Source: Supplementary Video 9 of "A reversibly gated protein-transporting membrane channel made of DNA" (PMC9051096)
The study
The authors build a channel from DNA origami, a square plate with a central opening and a hinged lid that is locked or unlocked by DNA strands. They test it on artificial lipid vesicles and planar lipid membranes. No living cells are filmed.

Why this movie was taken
It is the closed-lid condition of a protein influx assay, with no key strand added. Giant unilamellar vesicles (GUVs, POPC lipid, made with sucrose inside and glucose outside) are mixed with GFP (green, supplied in the outside solution) and the closed-lid channel carrying cholesterol anchors (LGC-C +chol, dye-labelled, red). Methods give about 20 nM channel and 2 µM GFP, on a confocal microscope at 40x and 37 °C, with vesicles settled on the slide bottom. Single merged two-colour panel. The printed clock (hh:mm) runs from 00:00 to 03:00 over 13 frames, so about 15 min apart if evenly spaced. A white scale bar is shown; its length is not stated for the movie.

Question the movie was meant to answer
Where are the GFP and channel signals relative to the vesicles, and does either change over 3 h?

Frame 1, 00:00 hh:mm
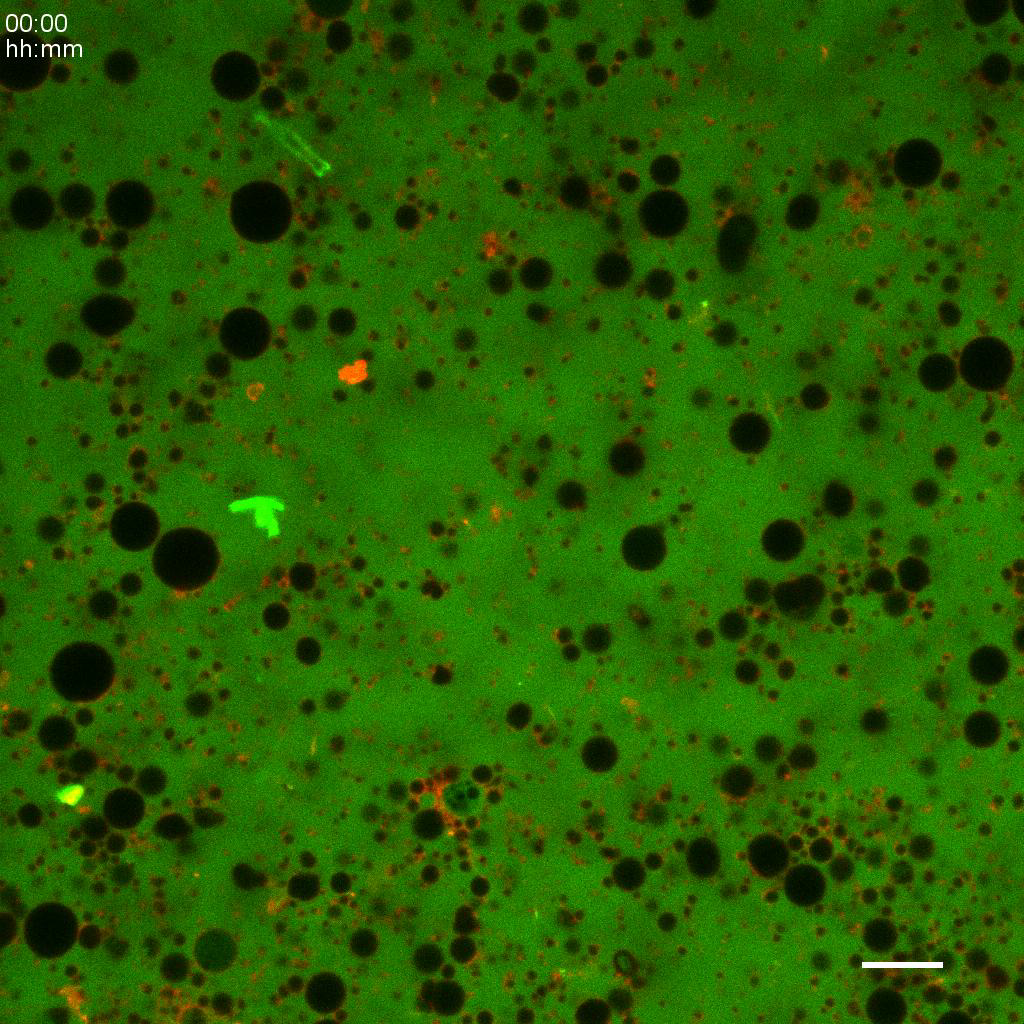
The POPC vesicles are sealed, cell-free compartments: each fluid bilayer encloses sucrose, which makes the vesicle denser than the surrounding glucose so it settles on the slide. GFP, a folded barrel a few nanometres across, is too large and polar to cross intact lipid on this timescale, so entry needs a defect or a sufficiently wide pore. The DNA channel's cholesterols should anchor its plate in the bilayer, with the opening as a possible route. Without key strand, the lid should stay locked, so the experiment asks whether channel-bearing membranes still exclude GFP over 3 h, despite the concentration gradient driving it inward.

At the start the membranes are holding that gradient: GFP fills the outside solution while nearly all large lumens are dark. The channel has already reached lipid, outlining many vesicles with faint, uneven rims and gathering more strongly among clustered small vesicles and in bright clumps, probably aggregates. Rim signal shows binding, not that the channels span the bilayer. A few compartments already hold GFP: a vesicle near the lower left at about half the outside level, and, in the lower central cluster, a larger compartment that encloses small dark vesicles beside a small vesicle close to the outside level. They probably leaked or took up GFP before filming, although out-of-focus haze could contribute. The intensely GFP-bright solid pieces are probably protein aggregates or debris, not filled vesicles.

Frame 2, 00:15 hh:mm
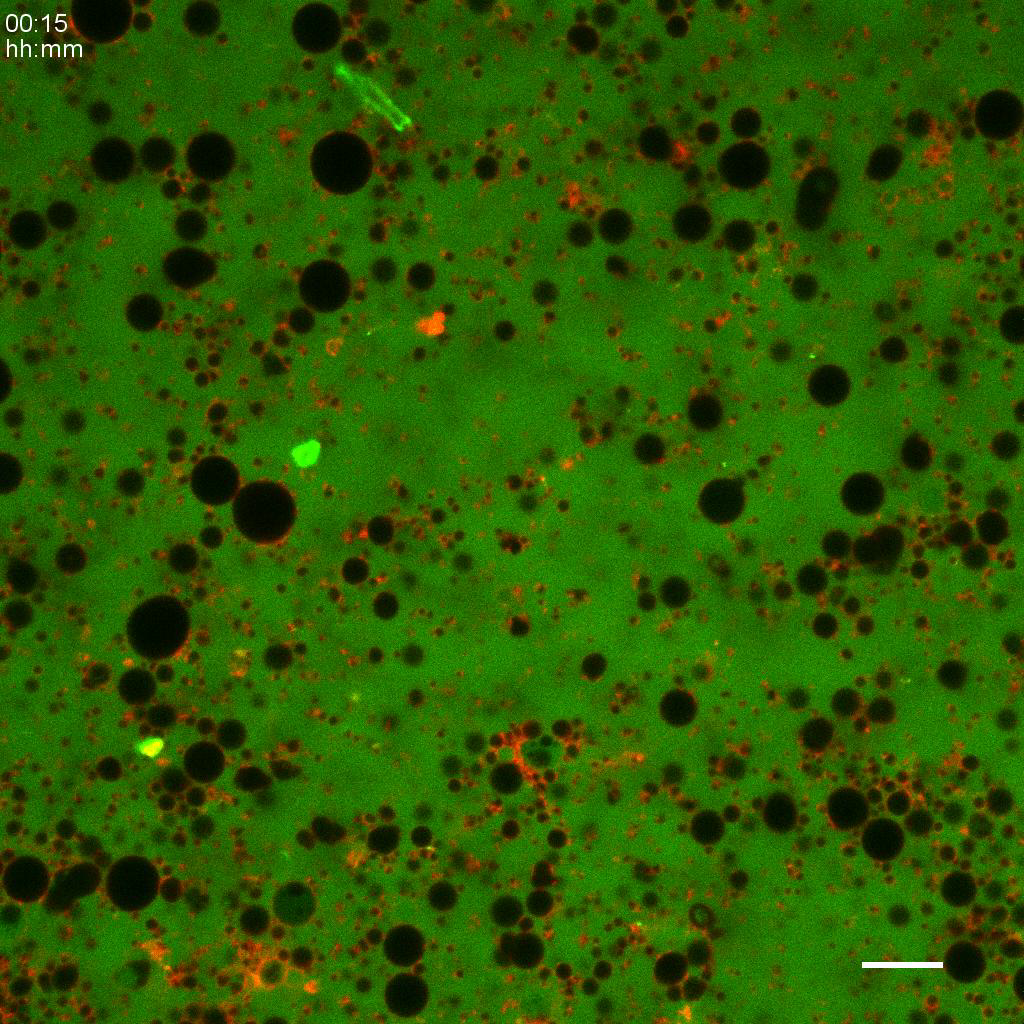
The channel appears to be accumulating on the membranes while the bilayers go on excluding GFP. Rims that were faint and patchy are now more continuous around many large vesicles, and the clustered small vesicles carry more channel signal. Dissolved plates are probably still reaching the lipid and anchoring by their cholesterols, with small vesicles offering much membrane area, although a slight focus change could sharpen some rims.

The same large vesicles, which have shifted together without bursting or fusing, keep dark lumens beside GFP-rich solution. More bound channel has therefore not produced detectable entry, as expected if the lids are locked or few plates span the bilayer. Fifteen minutes cannot separate these, and filling through only a few open pores could take longer.

The vesicle already holding GFP remains intermediate rather than equilibrating, which favours an earlier leak that resealed. The GFP-bright solid now shows a compact outline, probably because it tumbled.

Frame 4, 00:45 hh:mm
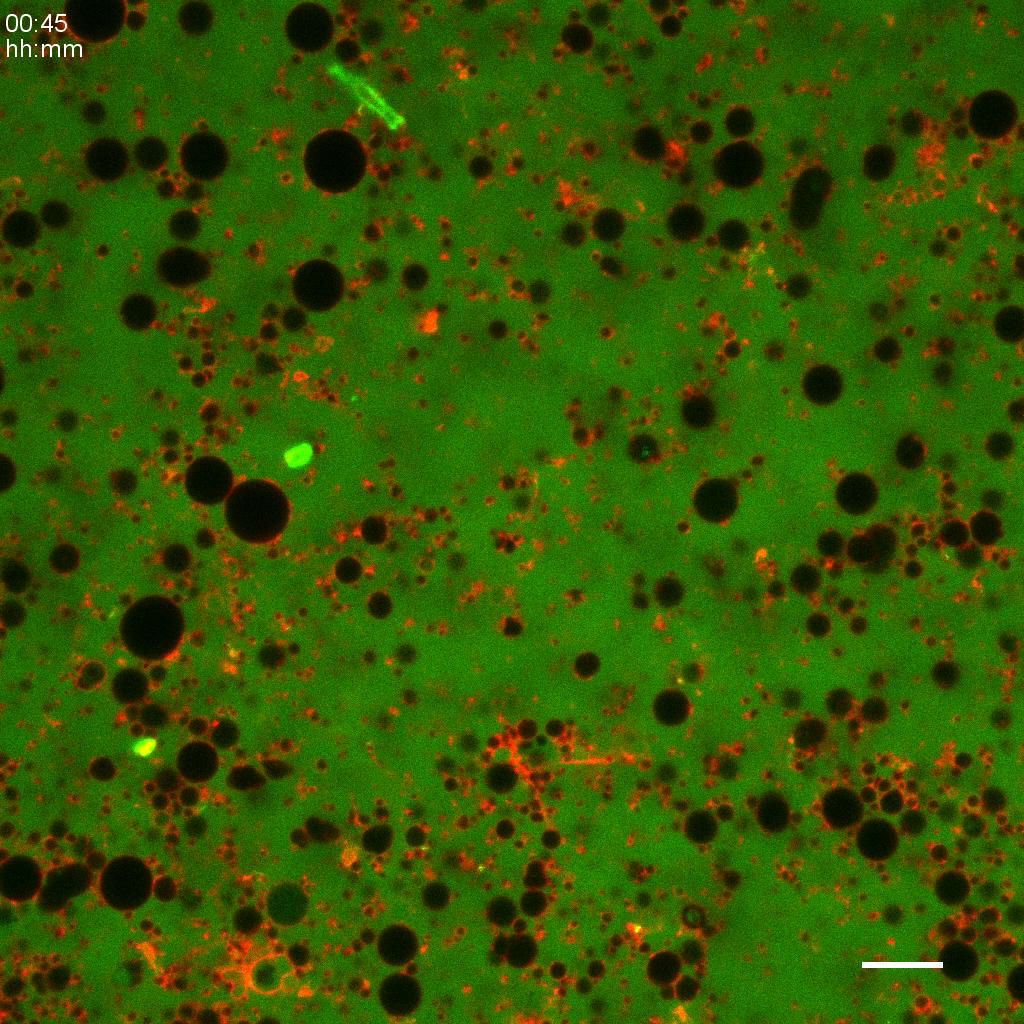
Channel keeps accumulating on lipid while most large bilayers still exclude GFP. Its signal strengthens steadily from 00:15, on every large vesicle that can be followed and on small vesicles and the patches between them. Cholesterol anchoring of dissolved plates probably continues, while settling of channel-coated small vesicles and aggregates could add to the patches. A channel-rich strand has sharpened beside the lower central cluster, perhaps a coated lipid tubule or aligned aggregates.

The large lumens remain dark after another 30 min of channel exposure, so binding alone is not making them detectably leaky, which fits a locked lid but does not prove insertion.

The compartments that held GFP at the start are still the exceptions. The lower-left vesicle looks more uniform, because a small dark vesicle no longer overlaps it, but its GFP stays at about half the outside level, which supports an early leak that resealed over a continuing one. In the lower central cluster, the GFP-bearing compartment and its small filled neighbour persist, so that GFP is not a momentary haze.

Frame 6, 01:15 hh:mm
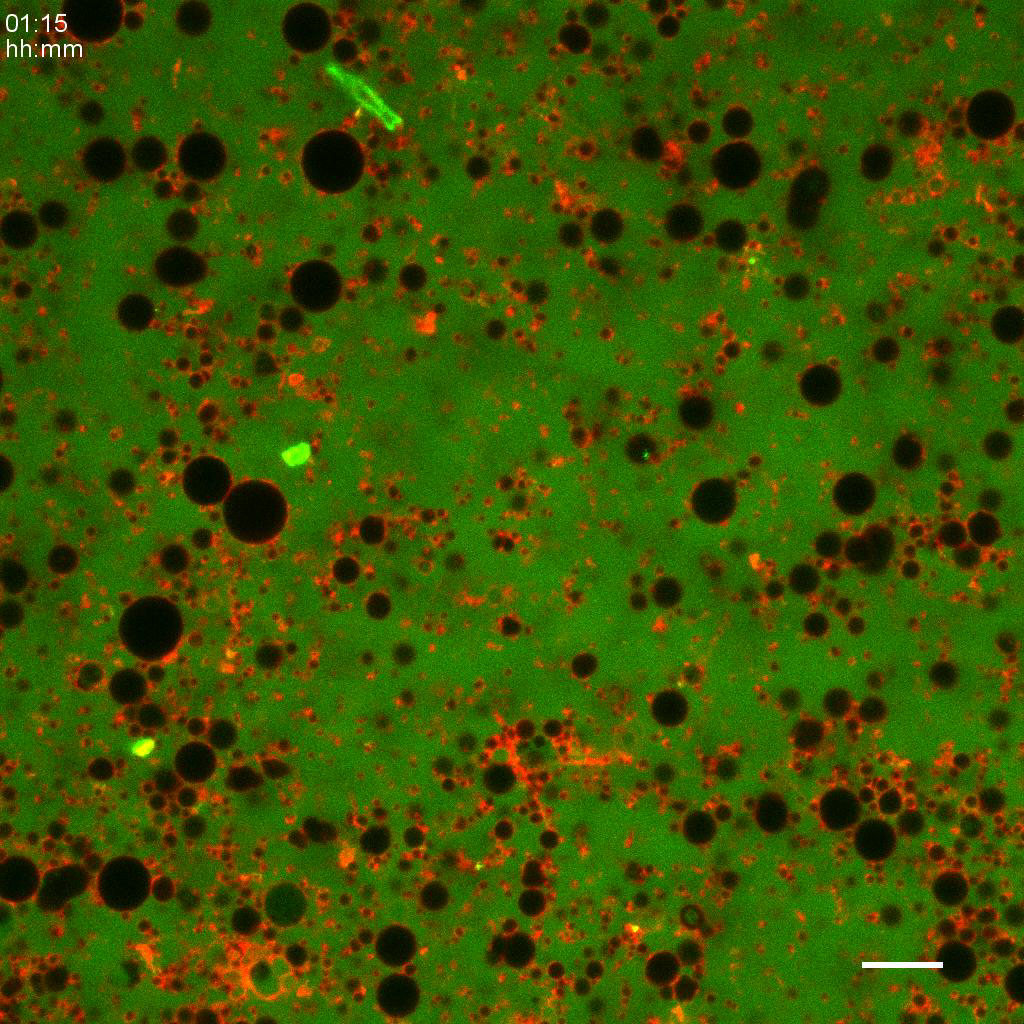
Channel is still loading onto the membranes, and the large bilayers that remain keep GFP out. Rim signal rises on every large vesicle that can be followed, by about 15% since 00:45 and at nearly the same pace as in the previous half hour, with matching gains among the small-vesicle clusters. Dissolved plates therefore probably still reach free membrane at 01:15, and no plateau is visible yet.

One vesicle is lost. A dark vesicle in the lower central group, about as large as its neighbours, is present at 00:45 and gone by 01:00; solution-level GFP fills its place and no channel-bearing rim encloses it, only a few channel-bearing fragments. It probably ruptured, though it may have floated off; a vesicle that had merely filled should have left its rim.

The other large vesicles keep their size and dark lumens, so rupture is rare at this coating. Each further half hour makes slow filling through a few open pores less likely, since even one pore tens of nanometres wide should probably fill a vesicle of ordinary GUV size within tens of minutes to hours. Locked lids and failure to insert both remain possible. The lower-left vesicle shows no clear gain in GFP, as expected if it resealed, and the GFP-bearing compartment in the lower central cluster persists.

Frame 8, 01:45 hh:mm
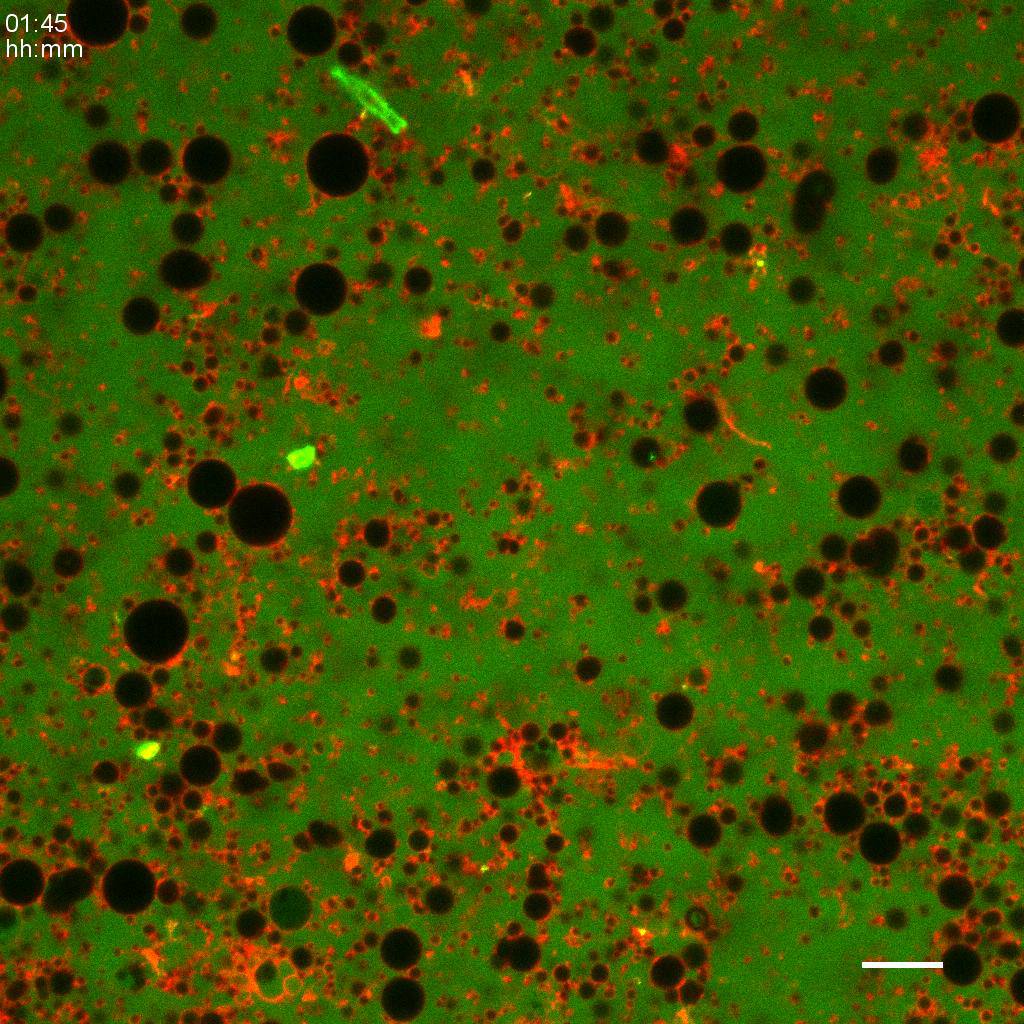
The bilayers are still holding the GFP gradient: the same large vesicles keep their size and dark lumens after another 30 min with channel on their rims. Channel keeps arriving, with rim signal up roughly another tenth since 01:15 on most large vesicles and on the small-vesicle clusters, a slower gain than before but not a plateau. The vesicle with intermediate GFP does not fill further, which again fits a leak that closed early.

The new feature is a thin, channel-bearing filament beside a mid-sized vesicle right of centre. It is absent at 01:15, present at 01:30, and by 01:45 has swung into a curved, outward-pointing position. Such bending suits a flexible lipid tubule coated with channel better than a rigid aggregate, and makes the tubule reading of the earlier strand somewhat more plausible. Crowded plates anchored on one leaflet could in principle help bend membrane into tubes; other cholesterol-anchored DNA origami has raised outward tubules on giant vesicles, but those plates were curved (PMC5824810). The filament may simply have drifted into focus, and its connection to the vesicle is unproven. That vesicle's lumen stays dark, so any remodelling has not made it detectably leaky.

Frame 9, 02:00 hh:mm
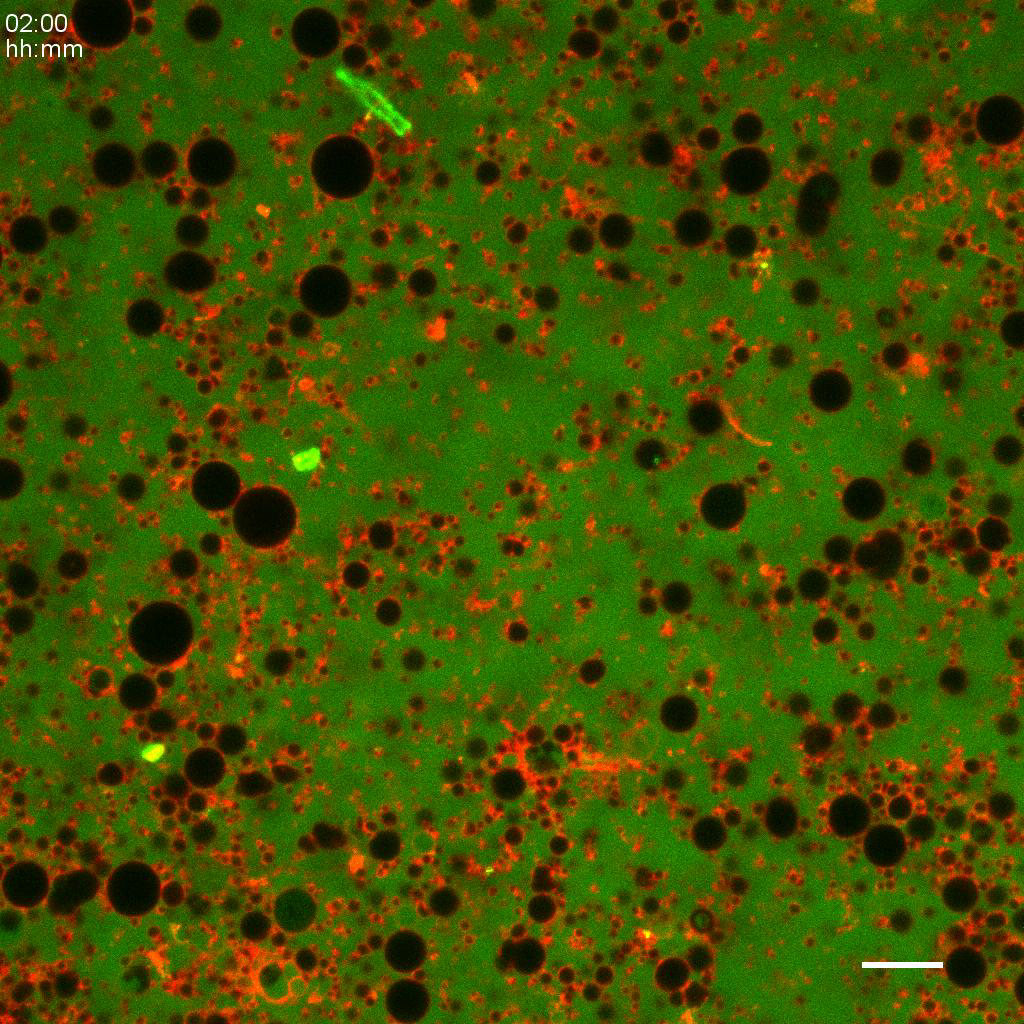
The large bilayers still hold the GFP gradient after two hours: the same vesicles keep their size and dark lumens, and the intermediate vesicle gains no clear GFP. Channel on their rims rises a few percent more, on most vesicles, so plates are probably still binding slowly.

The exception is one small vesicle in the lower part of the field, just right of a mid-sized dark one. Its lumen was dark at 01:45 and now matches the outside GFP level, while its neighbours stay dark. A thin channel-bearing rim still encloses it in the same place, so the membrane filled without rupturing, and replacement by another vesicle is unlikely. Such abrupt, isolated filling suits a local membrane defect or a rare leaky channel in a small volume.

A compact channel-rich clump now sits against a vesicle in the upper right. It probably settled or drifted in preformed, so part of the late channel gain need not mean new anchoring.

The curved filament keeps nearly the same shape, weakening my flexible-tubule argument: it may be stiff, or pinned to the glass or vesicle.

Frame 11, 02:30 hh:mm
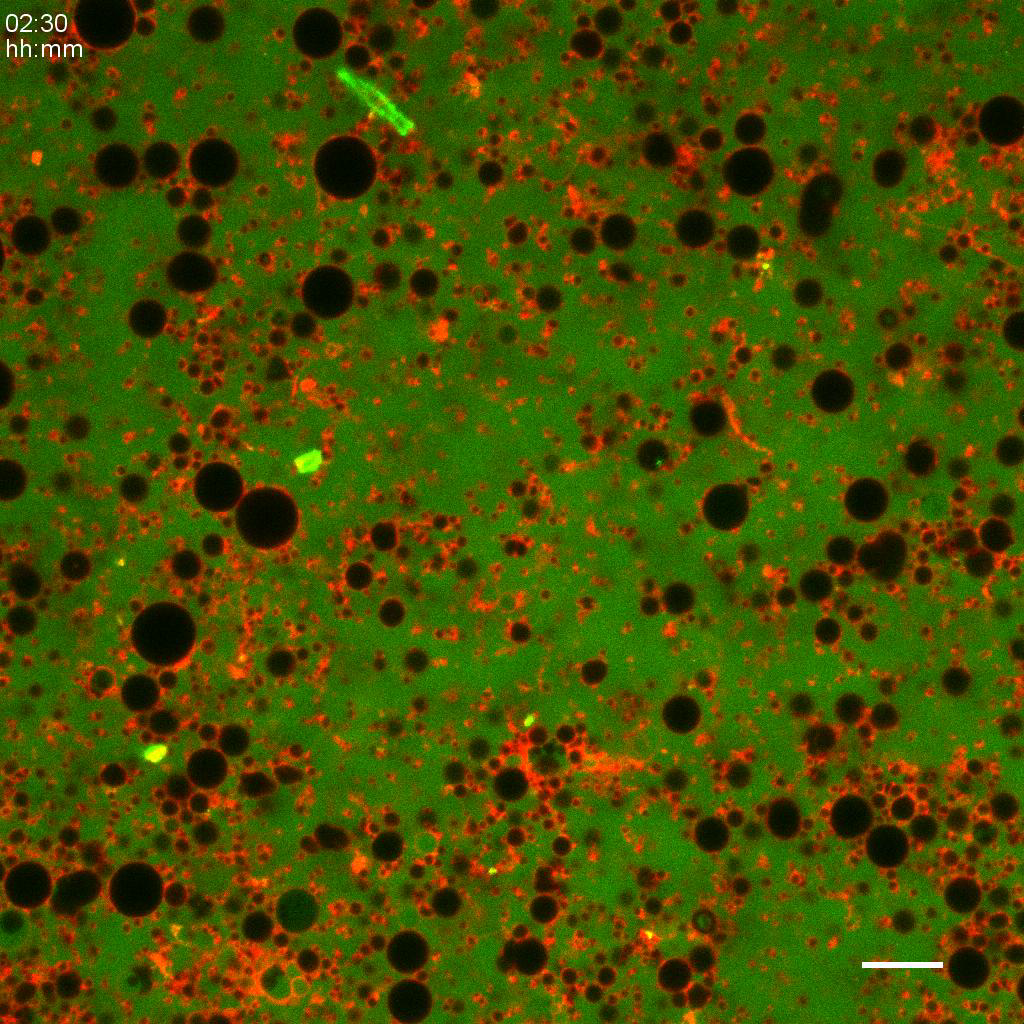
The bilayers still hold the GFP gradient at two and a half hours: the large vesicles keep their dark lumens and size. Channel on their rims continues to creep up, by about 6% since 02:00 on nearly all of them, so binding has slowed but not clearly stopped.

Failures remain rare and individual. The small vesicle that filled by 02:00 stays filled, which favours a real, lasting entry over a focus flicker. A small vesicle in the upper middle goes from dark to about 60% of the outside GFP level by 02:15 and then gains no more by 02:30. One brief leak that resealed would give such a step, although its outline also blurs and shrinks, so vertical drift could contribute. The older intermediate vesicle does not equilibrate.

The filament bends closer to its vesicle and becomes kinked and uneven, so my suggestion that it was stiff looks wrong; a flexible coated tubule or a loose string of aggregates fits better. The upper-right clump, still compact at 02:15, is now reduced to fainter patches in the same place; it may have partly come apart or tipped out of the focal plane. A GFP-bright particle arriving above the lower central cluster is probably drifting protein aggregate.

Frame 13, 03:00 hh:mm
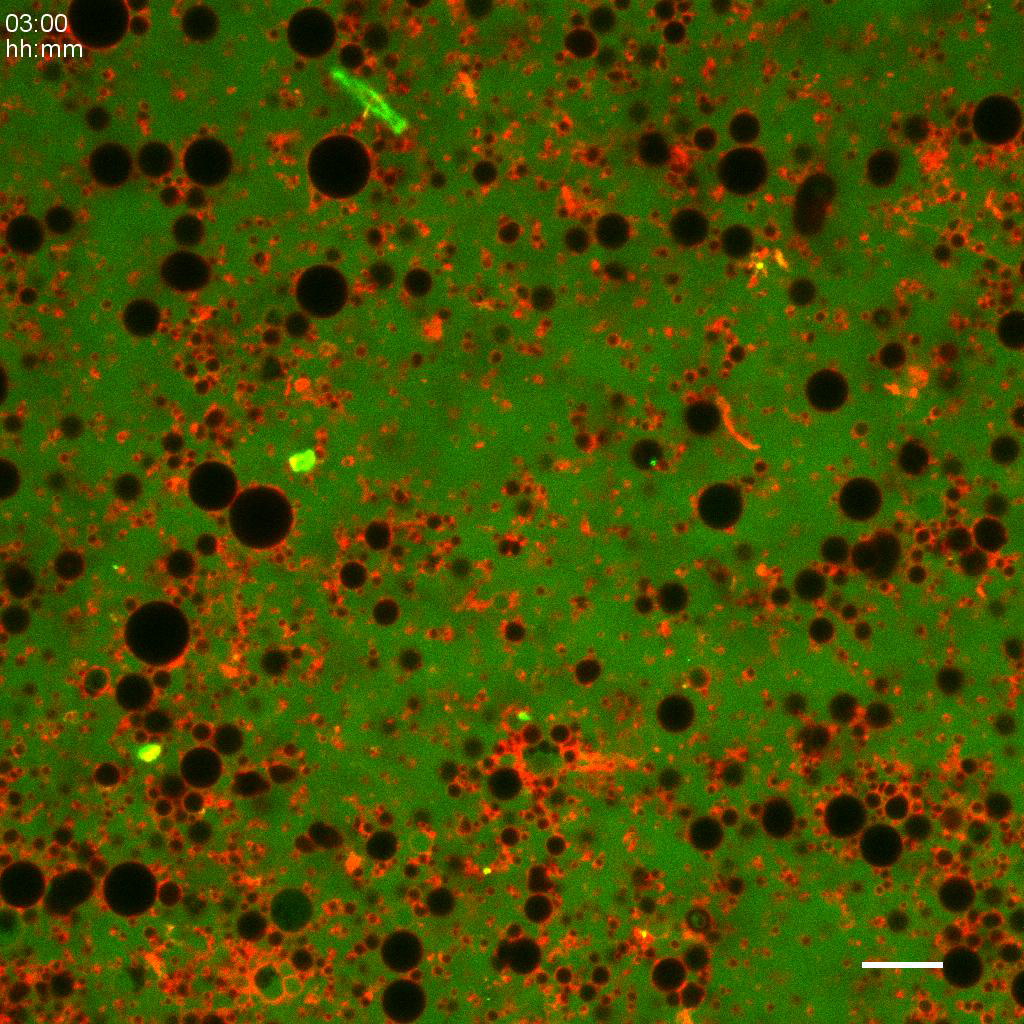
The large bilayers end the three hours still holding the GFP gradient: the same vesicles keep dark lumens and their size. Channel on their rims shows no gain since 02:30, the first half hour without one. Loading was therefore gradual, with only about half of it done in the first hour, and it levels off only now, as free plates or accessible membrane run low. Most vesicles never admitted detectable GFP. Locked lids would explain this, but so would plates that anchored without spanning the bilayer; this film alone cannot separate the two.

The leaky minority barely grows. The older intermediate vesicle still has not equilibrated, the small vesicle that filled by 02:00 stays filled, and the one in the upper middle stays part-filled. A small, blurred dark vesicle right of centre disappears between 02:45 and 03:00 without leaving a rim, so it probably ruptured or drifted off. The GFP-rich compartment in the lower central cluster looks more uniform as small dark vesicles shift to its edge.

The upper-right clump is compact again in the same place, so it probably left and re-entered the focal plane while stuck there, and another piece has joined it. The filament becomes a smoother, shorter arc, which makes a loose string of aggregates less likely; a flexible tubule partly tilted out of focus would fit.

